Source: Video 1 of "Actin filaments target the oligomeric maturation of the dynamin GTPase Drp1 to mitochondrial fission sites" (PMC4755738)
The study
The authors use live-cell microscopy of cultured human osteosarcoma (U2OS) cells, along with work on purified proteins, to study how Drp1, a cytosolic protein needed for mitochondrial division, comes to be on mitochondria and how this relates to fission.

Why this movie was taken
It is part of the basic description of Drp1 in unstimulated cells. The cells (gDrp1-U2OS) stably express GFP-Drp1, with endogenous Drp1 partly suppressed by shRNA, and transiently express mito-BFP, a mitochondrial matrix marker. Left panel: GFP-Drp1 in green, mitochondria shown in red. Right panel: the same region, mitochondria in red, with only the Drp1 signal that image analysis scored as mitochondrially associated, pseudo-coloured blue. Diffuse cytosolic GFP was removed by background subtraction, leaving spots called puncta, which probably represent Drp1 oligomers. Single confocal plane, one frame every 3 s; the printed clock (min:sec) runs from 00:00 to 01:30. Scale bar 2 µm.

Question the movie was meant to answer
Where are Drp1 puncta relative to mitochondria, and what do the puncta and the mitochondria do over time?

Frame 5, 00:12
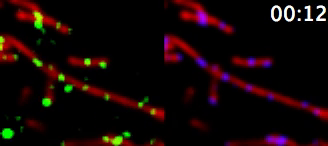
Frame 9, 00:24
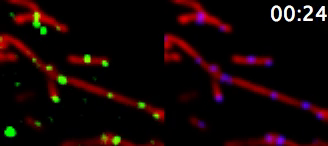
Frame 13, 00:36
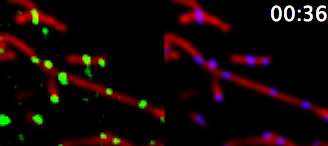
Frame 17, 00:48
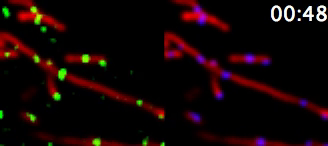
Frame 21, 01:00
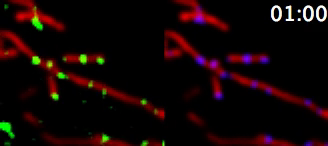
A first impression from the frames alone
An off-mitochondrial Drp1 assembly joins a resident punctum at the site that later divides. The frames show a punctum separating from the tubule by 00:09, a second one brightening on the tubule by 00:12, and the two becoming one compact body by 00:24. The matrix at this site thins from about 00:39 and separates by 01:09. The only convincing fission in the field therefore follows a sizeable step increase in Drp1, roughly 45 s earlier. Inference: preformed oligomers may be captured whole, rather than puncta growing only by subunit addition, and the captured assembly may have left the same membrane shortly before. Other contacts in the field reversed, and this is a single event, so causation is not shown.

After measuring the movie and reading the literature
Drp1 clump rejoins mitochondrion before it divides
In one event, a clump of the division protein Drp1 appears to drift off a mitochondrion, return and join a new clump where the mitochondrion divides about 45-57 seconds later, but similar contacts happen at a place that never divides, and the authors had already proposed that ready-made clumps can land on mitochondria.

The tests a causal claim needs, volumetric imaging and comparison over many fissions, cannot be run on this movie. There is one event at one dividing site.

Drp1 puncta come and go on mitochondria. The first reader proposed that an off-mitochondrial punctum joined a resident one where the tubule later divided. The movement is seen: a punctum moves from the tubule edge to 0.57 um outside the matrix at 00:09, where the authors' association channel gives it no signal. At 00:12 a new punctum is on the tubule, and the fitted separation falls from 1.03 to 0.22 um in 12 s. The matrix gap is lasting from 01:09-01:12.

Several measurements go against the fuller account. The 'resident' was absent one frame earlier. The GFP gained is not kept: it falls to a one-punctum level by 00:30-00:33, rises, then drops before the gap. The matrix at the site was already dim before contact and briefly brighter during it. Summed GFP roughly adds on contact, but clipping and a rolling-ball radius of 0.304 um make that weak evidence.

Contact is not special to the dividing site. At an upper-left crossing an outlying punctum joins, separates and joins again, with no division. A detector that finds the target event finds 8 close-pair episodes in the field, of which 1 precedes division. Outside the crossing, close pairs number 8, against 14.2 expected by chance. In 0 of 5 other movies did I see off-mitochondrial capture before fission. The 57 s from the new punctum to the gap is ordinary for this paper, whose mean lag is 76 s, and merging is common while only 2.5% of puncta take part in fission. I infer ordinary Drp1 exchange at a site that happened to divide. Fusion, the carrier of the outlying punctum and any effect on division are untested.

The general idea is in print. The Discussion reports puncta apparently moving from cytosol to mitochondrion, perhaps from another membrane; Figure 10 draws oligomer exchange; Figure 2 and its supplement show merging and splitting of bound puncta. A review reports ER-borne Drp1 passing to division sites. Figure 1A marks this fission-site punctum at 0 and 27 s but skips the exchange between. What is left is a detail: that punctum left and was at least partly replaced within 27 s, and may have been recaptured.

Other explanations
Not mutually exclusive.
(a) Overlap in projection without fusion, one assembly then leaving: about 35%. For: lobes persist to frames 10-13, GFP returns to a one-punctum level at frames 11-12, and pair proximity is no more than chance. Against: compact bodies at frames 12 and 14-18; monotone-like approach.
(b) The outlying punctum sat on ER, actin or another organelle: about 50%, untestable, no marker. It stays within about 0.6 um of the matrix.
(c) Identity swap: the outlying punctum left (a 7.6k punctum appears about 2 um away at (80,111) in frame 6) and the tail in frame 6 was new: about 12%. Against: smooth separation series.
(d) The merger specifically drove fission: about 4%. Against: the non-dividing crossing, 1 of 8 episodes before division, GFP lost before the gap, matrix already dim before contact.
(e) Focus or matrix-marker artefact at the division: below 5%. Against: the gap persists to the end, flanks stay bright, Drp1 marks both sides of the gap at frames 29-31.

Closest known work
Nearest opened: PMC4755738 (source). Same: ready-made puncta apparently land on mitochondria, bound puncta merge before fission, merging reverses. Differs: maturation is described for bound units; this event is not described.
PMC7432047 (review, opened): Drp1 oligomers lie as puncta on the ER and are transferred to the mitochondrial division site at ER contacts, citing Ji et al. 2017 J Cell Biol. That primary paper was not available, so its details are unchecked.
PMC8602864 (passages): cytosolic Drp1 includes higher-order oligomers and Mff prefers them; no capture event.
PMC7479153 (passages): GFP tagging alters Drp1 oligomerisation; a caution on puncta behaviour.
Left as new: only the possible departure and return of one punctum to the same place.

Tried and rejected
- Ridge trace at frame 3 failed; manual profile shows matrix present.
- Blue overlay altering red: rejected, both panels agree.
- Whole-field brightness changes: best reference punctum CV 0.17, branch-tip reference CV 0.37, so single-frame GFP swings are not over-read.
- Thresholded labels for counting contacts: rejected, touching puncta fuse into one label and the target is partly lost; replaced by a sub-punctum detector that finds the target at frames 3, 5 and 6.
- Frame-shuffle null: biased towards no difference because the punctum at the crossing is nearly stationary; a matched-distance null was added.
- Repeated frames: none.
- Primary paper on ER-borne Drp1: not in the open collection.

